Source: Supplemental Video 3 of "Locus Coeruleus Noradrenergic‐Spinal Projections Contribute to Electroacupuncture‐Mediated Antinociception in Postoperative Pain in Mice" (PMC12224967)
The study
The authors use a mouse model of postoperative pain (plantar incision of a hindpaw) and test how electroacupuncture acts on pain, looking at noradrenergic neurons of the locus coeruleus (LC) and the spinal dorsal horn.

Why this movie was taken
It is one of four noradrenaline (NE) recordings under different interventions; the text assigns this one to optical activation of LC noradrenergic neurons. DBH-Cre mice carry ChR2 in these neurons (blue laser) and the fluorescent NE sensor NE2h in the lumbar dorsal horn, filmed with a GRIN-lens miniscope. The mouse is probably plantar-incised. The sensor is meant to brighten when extracellular NE rises. Screen recording of analysis software: left, 'Trimmed' raw fluorescence; right, 'DFF' (relative fluorescence change) with three hand-drawn orange regions; bottom, their traces C0-C2, drawn in full from the start, with a moving time cursor. The time axis covers about 360 s, played back accelerated. Laser onset is not marked; no scale bar.

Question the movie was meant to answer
Does the NE sensor signal in the dorsal horn change during optical stimulation of LC noradrenergic neurons, and if so where and how fast?

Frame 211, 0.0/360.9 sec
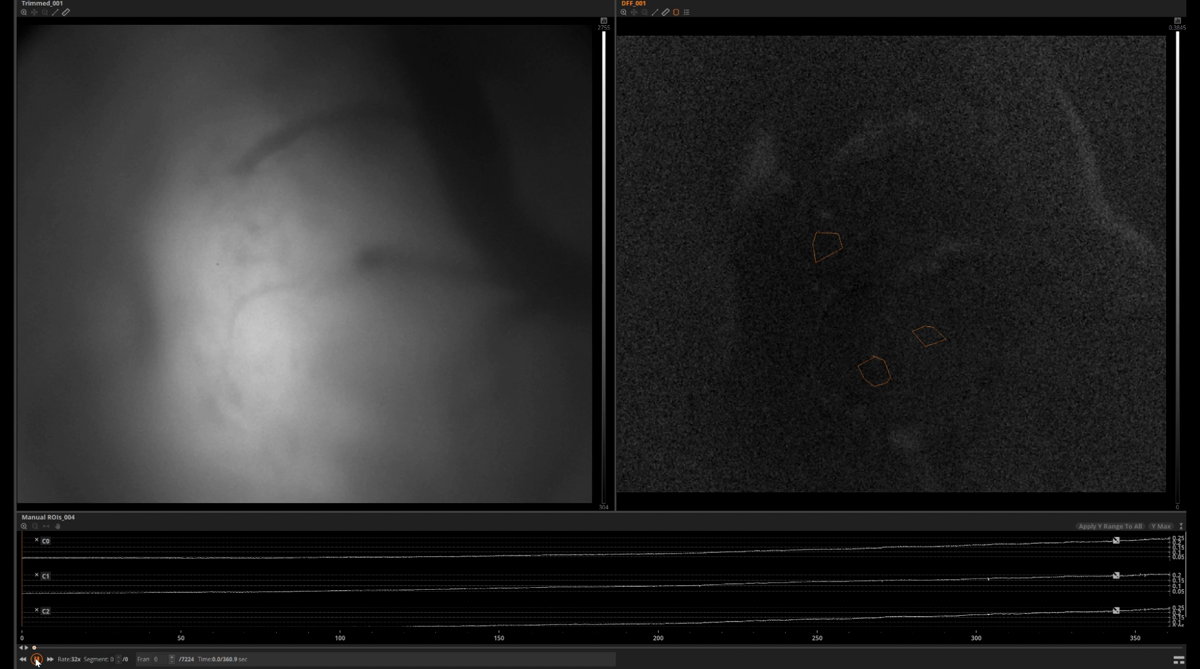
Noradrenergic neurons of the locus coeruleus send long axons down to the lumbar dorsal horn, where pain input from the hindpaw first reaches spinal neurons. Their varicosities release NE largely into the extracellular space, where it diffuses until transporters clear it. In other work, NE acting on α2 receptors reduces transmitter release from nociceptive afferents and hyperpolarizes dorsal horn neurons, dampening pain signals. Here ChR2 lets blue light drive the LC neurons, and NE2h in the dorsal horn should report whether the resulting firing raises NE locally.

At this moment the dorsal horn is near its reference NE level: the three regions are as dark as their surroundings in the DFF view. The bright raw field shows where sensor fluorescence is collected, not high NE; it is diffuse, without resolvable cells or axons. A large vessel and its branches cross it as shadows, since blood absorbs light. Faint DFF streaks along the vessels probably reflect slight tissue movement or blood-volume differences rather than release.

The pre-drawn traces start low and climb over minutes in all three regions. With laser onset unmarked, that could be NE accumulating under LC drive, or slow drift in focus, blood absorption or baseline.

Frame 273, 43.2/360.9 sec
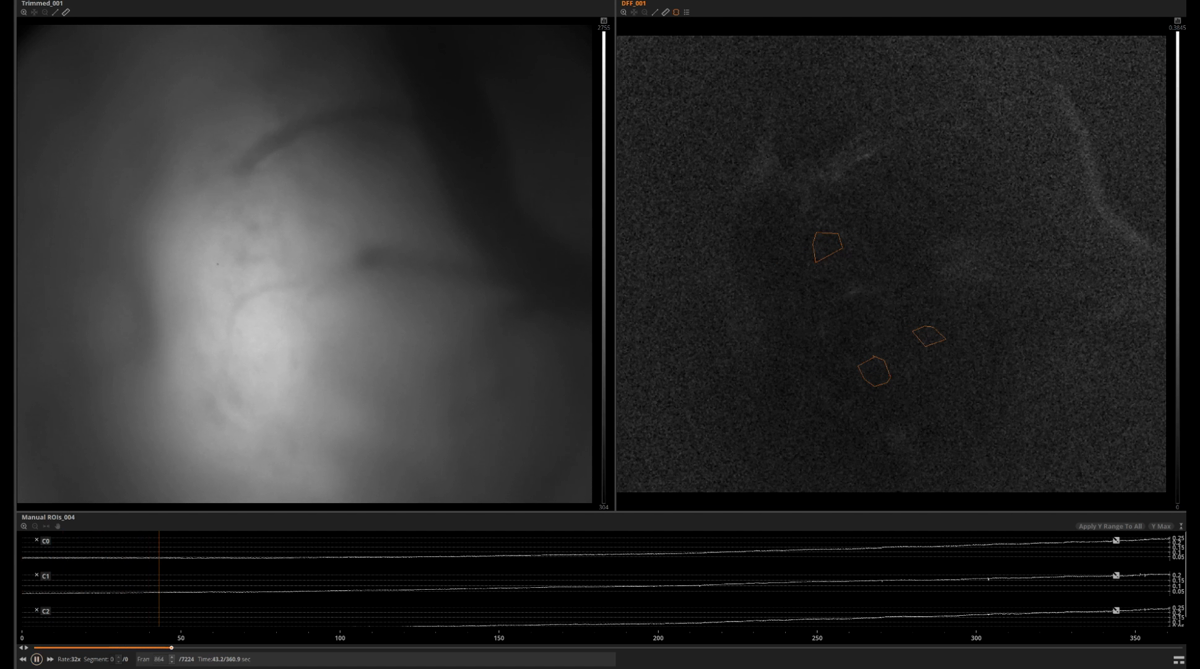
Extracellular NE in the dorsal horn stays near its reference level through these first 43 seconds. The three regions remain as dark as the tissue around them in the DFF view, and C0 and C1 are almost flat up to the cursor. C2 lies below its plotted range until about 120 s, so its early course can't be read. Genetically encoded NE sensors generally respond within seconds or faster, so a strong synchronous burst of release from LC axons should have produced a visible step. Either the laser is not yet on, or any release so far is too small or too slow to stand out.

What does fluctuate is the vasculature: faint streaks come and go along different branches, while the tissue between them stays dark. This favours the earlier reading of slight cord movement (breathing, posture) or changing vessel calibre, since NE diffusing from scattered varicosities should not repeatedly outline vessels.

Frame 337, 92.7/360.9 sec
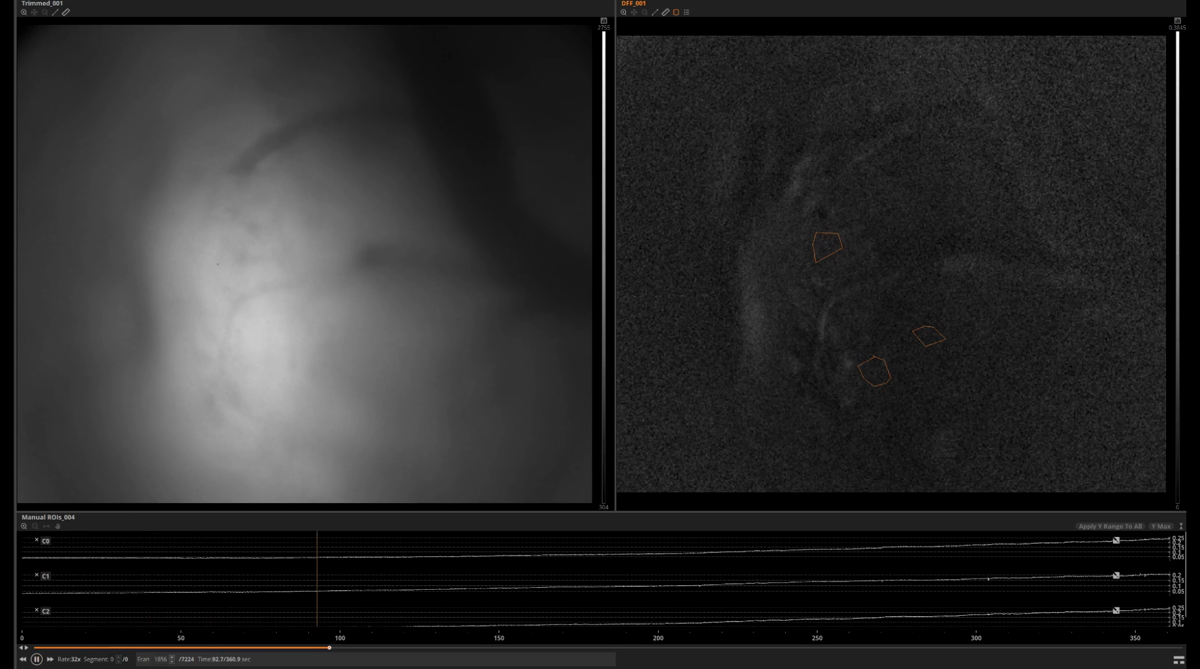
The dorsal horn still shows no stepwise NE release response by 93 s, but its tissue is beginning to diverge. C1, whose values match the upper region, has crept from about 0.035 to 0.05 ΔF/F, while C0 stays near 0.04 until about 85 s and then turns upward. C2 remains below its plotted range. All three regions still look about as dark as nearby tissue. If LC axons are already being driven, the extra NE is small or builds up slowly, and it shows first around the upper region.

The tissue around the vessels changes more. The streak along the large vessel fades, while a thin curved branch, small spots near the regions and the border of the bright tissue gradually strengthen. This looks less like streaks that simply come and go, as I described earlier, and more like a slow trend with fluctuations on top. Some bright marks lie beside dark ones, which fits the cord shifting slightly under the lens. Vessel narrowing is an alternative, since less blood would absorb less light. NE can constrict vessels through α1 receptors, but nothing here links these changes to NE. Such movement could also feed into the slow trace rise.

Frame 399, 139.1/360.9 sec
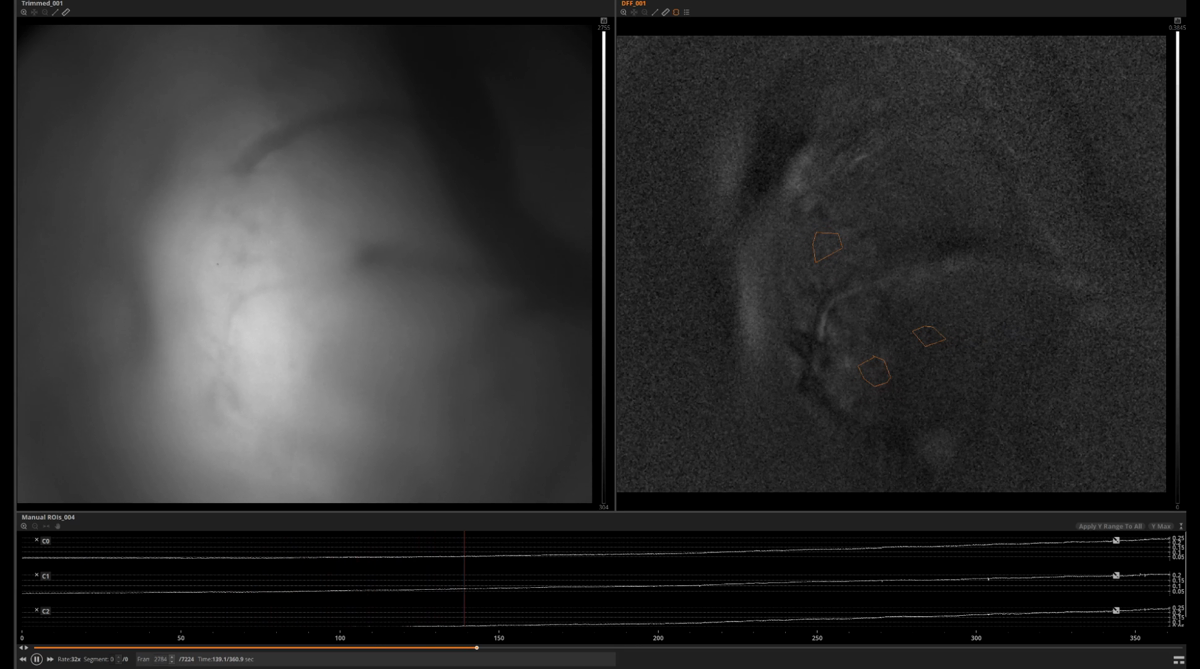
Extracellular NE in the dorsal horn may be starting to rise, but only slowly. C0 and C1 creep upward without a step, and C2 enters its plotted range near 120 s and climbs smoothly. The tissue around the upper region looks slightly brighter in the DFF view, while the other two regions barely differ from their surroundings. If LC axons are being driven, this would fit weak tonic release slightly outpacing reuptake better than a synchronous burst. A uniform baseline drift fits less well, because C1, matching the upper region, gains about twice as much as C0 in this interval; an uneven optical change remains possible.

The stronger change is at the vessels and tissue border. The curved branch brightens along its length while a dark band forms along one flank, and a dark patch deepens beside the brightening upper border. Such pairs arise when an absorbing vessel moves off one strip of tissue and onto the next, so they favour gradual cord displacement and weaken my vessel-narrowing alternative. Their strengthening as the traces rise means displacement could contribute to the apparent NE signal.

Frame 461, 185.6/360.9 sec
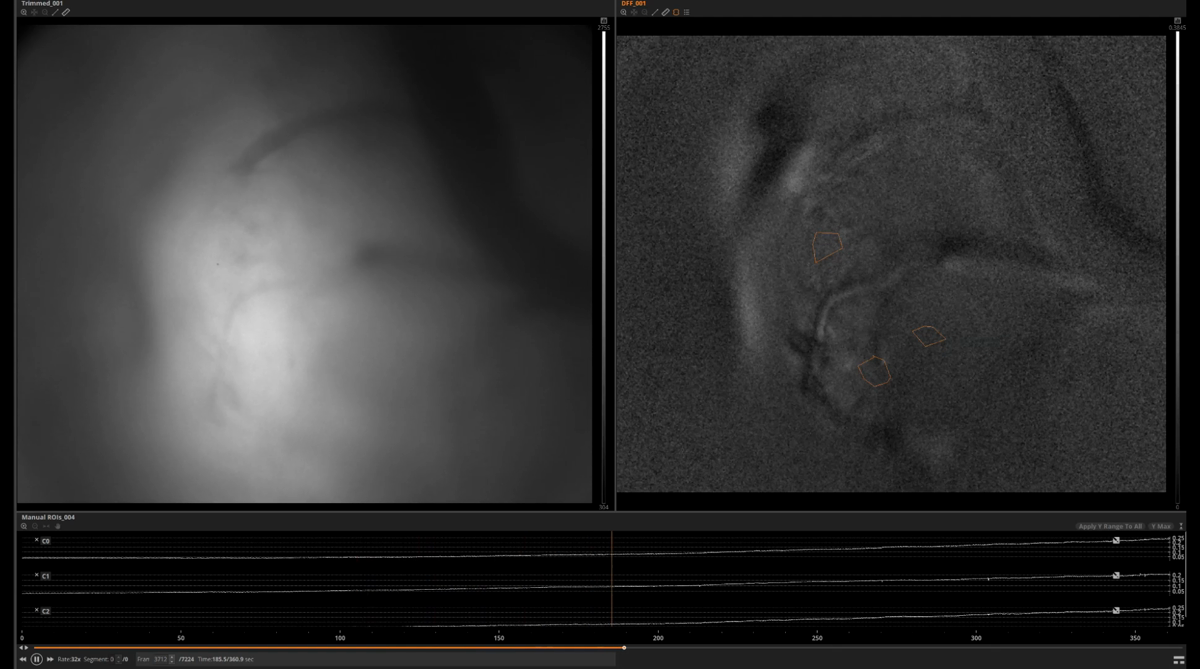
NE in the dorsal horn may be building up diffusely: the tissue between the vessels, including around the three regions, becomes slightly brighter in the DFF view, and C0-C2 all climb without a step. Slow accumulation under tonic LC drive could do this, because released NE spreads beyond the varicosities and overlaps between them. The lift reaches most of the field but is uneven. Since the start, tissue around the upper region and in the bright core has gained about 0.06 ΔF/F, the outer margin about half that and the large vessel still less. That suits release in sensor-rich tissue blurred by scattered light better than a uniform change in baseline or illumination. The regions still blend into neighbouring tissue, so no local release site is resolved.

The cord also continues to shift, probably. The side branch now has a sharper dark flank opposite a bright one, and a dark rim appears along the large vessel's edge, as if it now covers tissue that was clear before. Vessel widening could also darken that rim, but the branch's paired flanks favour displacement. The fine vessels in the core have slid sideways by less than a tenth of the arching branch's width, so sideways movement alone explains a broad rise in smooth tissue less well than I suggested earlier. A slow change in depth is not excluded.

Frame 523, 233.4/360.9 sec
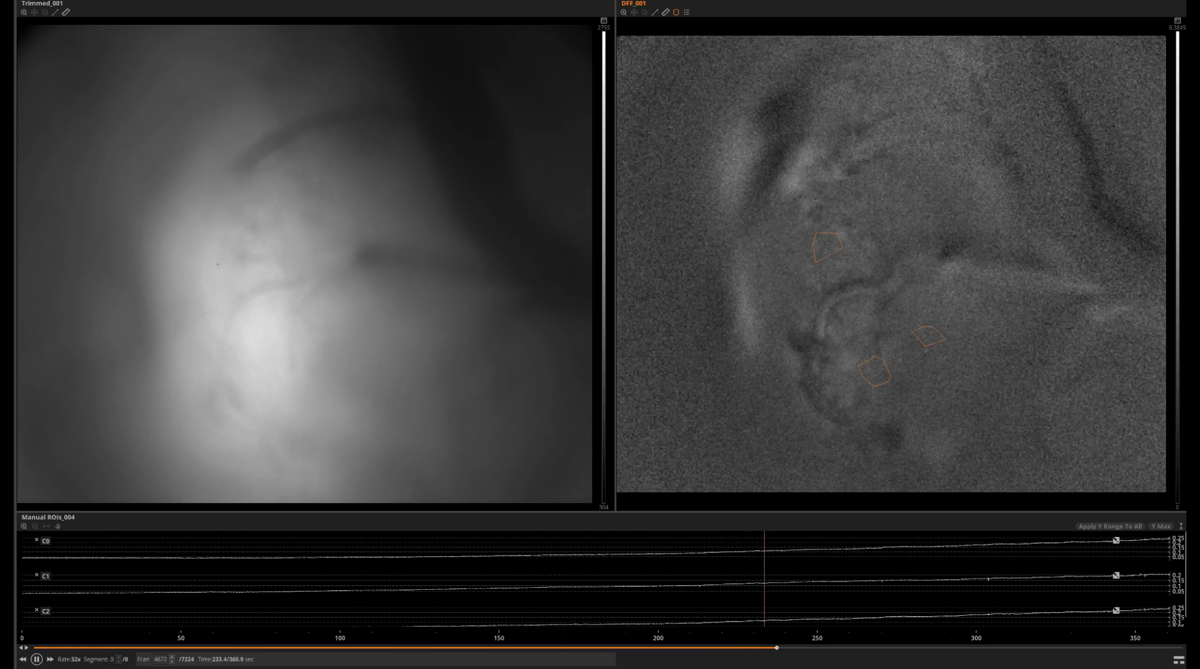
The NE sensor signal now rises faster throughout the dorsal horn: from about 210 s all three traces steepen to roughly twice their earlier rate, without a sharp step or plateau, and most of the tissue is brighter in the DFF view. If LC axons are being driven, this would mean release exceeds reuptake by a growing margin and NE spreads widely. The sensor-rich core has by now gained about 0.1 ΔF/F, twice the gain of the outer margin or the tissue beyond the large vessel, which is what release into sensor-expressing tissue would predict. But the margins and the large vessel speed up at the same moment. Blood inside a vessel carries no sensor, so at least its smaller rise must be scattered or out-of-focus light, or an optical drift. The frames cannot separate an acceleration of NE release from a change in optical conditions shared by the whole field.

The vessels behave differently: the curved branch's bright streak weakens, while the large vessel's dark rim deepens slightly. The sideways displacement of the core has stopped growing as the traces steepen, further evidence that sideways movement alone does not produce the rise.

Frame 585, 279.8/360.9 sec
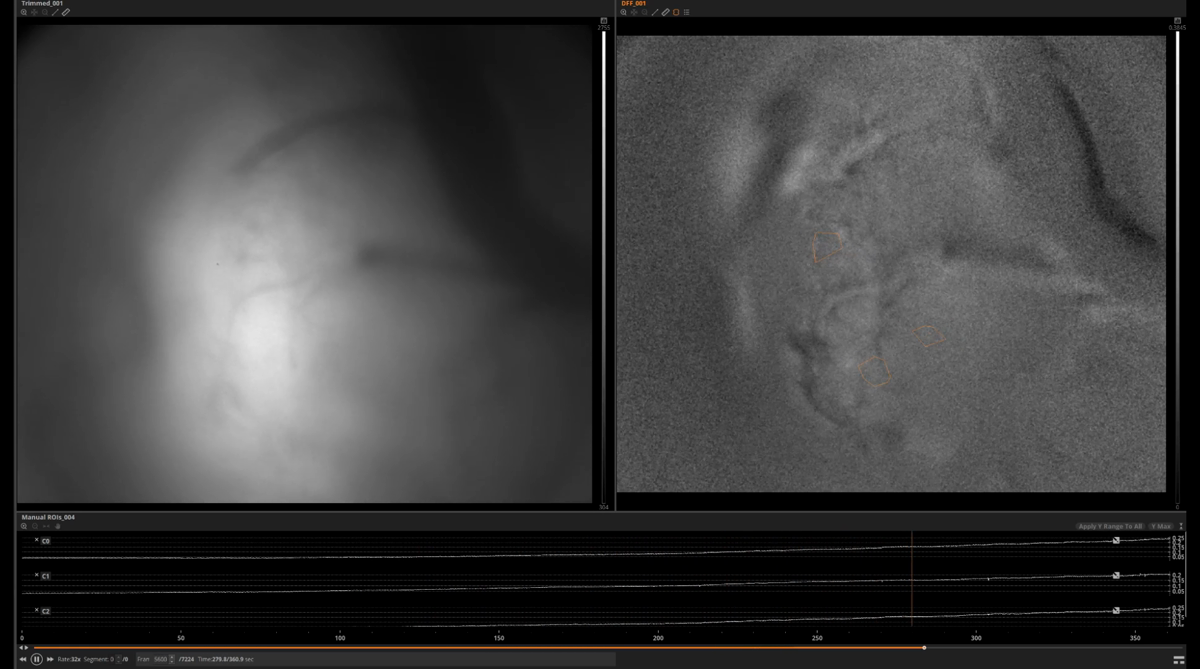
NE sensor fluorescence keeps building up through the dorsal horn, but the place that rises fastest has changed. C0, which matches the region nearest the side branch, and C2, matching the lowest one, now climb about twice as fast as C1, and C0 overtakes C1 near 270 s. Tissue between the large vessel and its branches brightens more than the outer margin or the area beyond the vessel. A purely proportional change in illumination should lift ΔF/F evenly, so it fits poorly. Sustained NE release from LC axons that builds up later in this part of the field would fit. So would a slow focus change, less blood absorbing light there, or tissue sliding under the lens: the border on the far side of the core, which brightened earlier, now gains little. The regions still do not stand out from neighbouring tissue, so no local release site is resolved.

The vessels again follow their own course. The curved branch's bright streak strengthens briefly and then fades, whereas the arching branch above the upper region begins to brighten in the DFF view. The dark rim on the large vessel's far edge deepens. The fine vessels of the core drift back toward their starting position, so cord movement continues alongside the smoother rise.

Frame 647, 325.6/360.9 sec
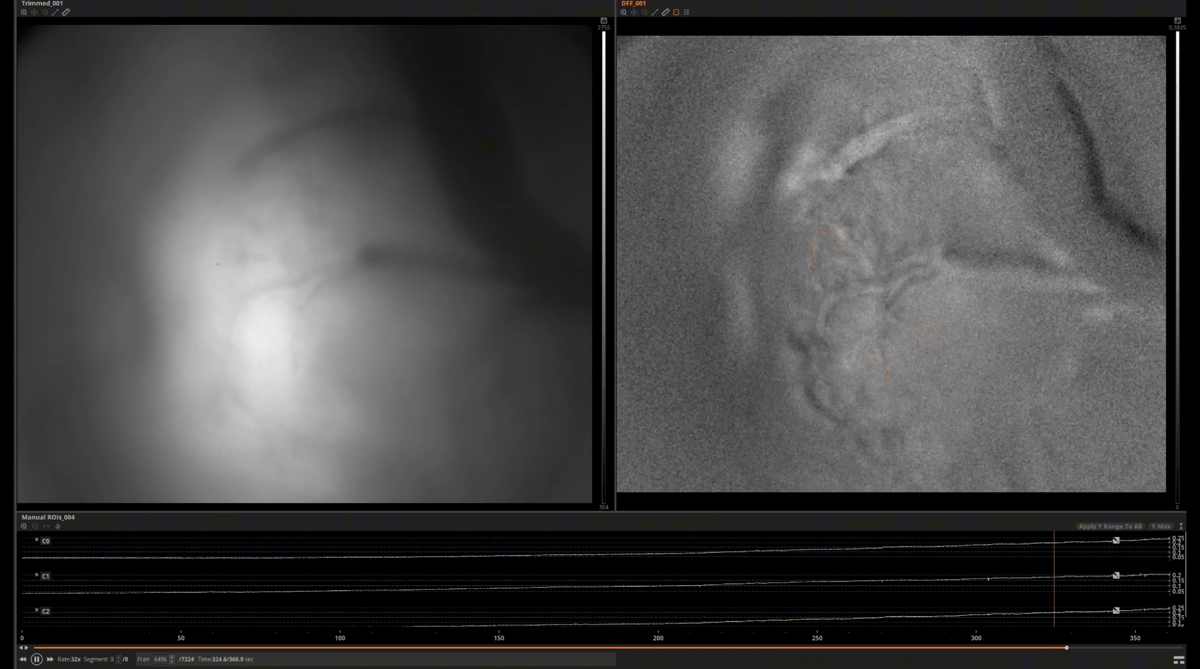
NE sensor fluorescence keeps rising gradually through the dorsal horn: tissue between the vessels is brighter again in the DFF view, and C0-C2 climb without a step or plateau, C1 more slowly than the other two. If LC axons are being driven, release would still exceed reuptake after several minutes. The three regions still blend into neighbouring tissue, so the signal suggests a broad change across the sensor-rich tissue rather than discrete release sites.

The vessels now change more distinctly. Fine branches through the sensor-rich core become crisply outlined by bright and dark edges, and the side branch looks narrower and darker in the raw view, so the cord has probably shifted in depth as well as sideways. A depth shift could also add to the rise. The arching branch brightens along most of its length in the DFF view as its shadow in the raw view grows fainter without becoming narrower. That argues against constriction. Brighter tissue or scattered light in front of the vessel, less absorbing blood in it, or a change in its depth would each fade the shadow. The large vessel's dark rim stays and deepens slightly while the sensor signal keeps rising.

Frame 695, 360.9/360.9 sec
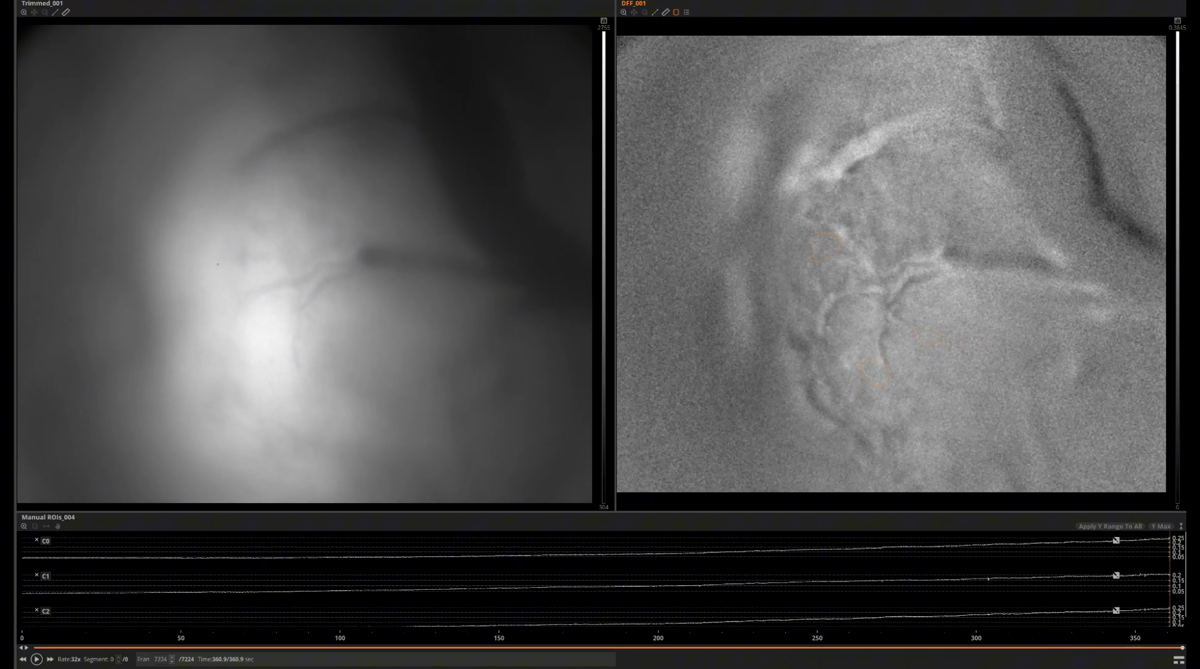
NE sensor fluorescence in the dorsal horn is still rising when the recording ends. Tissue between the vessels brightens further and stays brighter than the area beyond the large vessel. C0-C2 finish at their highest levels, about 0.24, 0.20 and 0.24 ΔF/F, without a plateau. If LC axons are being driven, extracellular NE has not yet reached a balance between release and reuptake.

The fine vessels sharpen further, and a thin branch running down toward the lowest region stands out more clearly as a dark line. The cord has probably kept shifting sideways or in depth, so a focus change may add to the late rise; more blood in that branch is an alternative. The arching branch brightens more than its surroundings and its raw shadow fades again, still without narrowing, while the large vessel's dark rim changes little.

Overall, the movie shows a slow, broad rise over minutes, with no fast step or discrete release site. It begins around the upper region, steepens everywhere near 210 s and ends highest in the other two regions. That is compatible with sustained NE release spreading by diffusion, but without laser timing or an unstimulated control, these frames cannot attribute it to LC activation.

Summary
Locus coeruleus (LC) noradrenergic neurons project to the lumbar dorsal horn, where NE from their varicosities spreads until transporters clear it and can dampen nociceptive transmission. NE2h should report that extracellular NE; ChR2 is meant to drive its release.

For about the first 85 s the dorsal horn stayed near its reference level, except around the upper region, where C1 crept from 0.035 to 0.05 ΔF/F. C0 then turned upward, and C2 entered its plotted range near 120 s. Near 210 s all three traces steepened about twofold. C0 and C2 then rose faster than C1, C0 passing it near 270 s. They ended at about 0.24 (C0, C2) and 0.20 (C1) without a sharp step or plateau. The bright core gained about twice as much as the outer margin and the tissue beyond the large vessel, a difference already present by 186 s.

Vessels changed on their own course. Fine vessels slid slightly sideways, then back past their starting position, and the side branch sharpened while the arching branch's shadow faded. Sustained NE accumulation is possible, but focus, blood absorption or drift could contribute.

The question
The movie answers this partly. NE2h fluorescence does rise in the dorsal horn: the regions match dark surroundings at 0 s, lift slightly by 186 s, and are clearly brighter at 280 and 361 s. The rise is broad, strongest in the sensor-rich tissue between the vessels, with no discrete release site. It takes minutes, starts near the upper region and later becomes fastest around the other two.

The movie does not show that LC stimulation causes it. Laser onset is unmarked, so latency cannot be measured, and there is no laser-off period or unstimulated control. Sister recordings from the study give context: with sham electroacupuncture the signal falls slightly, with electroacupuncture it rises by about 0.05 and levels off, and with LC inhibition plus electroacupuncture it falls by about 0.2. The directions fit LC-driven NE, but they are single recordings from separate fields, and the last shows that a slow monotonic change of similar size is not unique to LC activation. Sharpening vessels at 280-361 s show that the optical conditions here also changed.

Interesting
1. The sensor signal climbs for minutes and steepens near 210 s, although in the parabrachial complex NE2h responds to a pinch in under a second and decays with a time constant of 15-20 s (PMC10162360). Tonic release may outpace reuptake, or the baseline may drift. I am unsure. Marked laser on/off epochs, an NE-insensitive sensor, and a transporter blocker would separate these. The insensitive sensor matters because in cortex, widefield signals from another NE sensor resembled those of plain GFP, through changes in blood absorption (PMC12119086).

2. The arching upper branch brightens along its length in the DFF view, while its raw shadow loses about a third of its contrast without narrowing. Constriction is therefore unlikely. Brighter tissue in front of it, less absorbing blood, or a depth change could explain it. The side branch sharpens meanwhile, so a tilt or focus shift is my low-confidence favourite. Labelled plasma and a stack of focal planes would test this.

3. The rise starts around the upper region but ends larger in the other two, and is weaker beyond the large vessel. LC innervation, NE clearance or sensor expression might differ, or background light may dilute ΔF/F. Because the tissue slid sideways and then back over the same minutes, the apparent spread could also come from movement. Motion-corrected analysis, mapping sensor and DBH-positive axons histologically, and applying NE to measure the local maximum response would help.

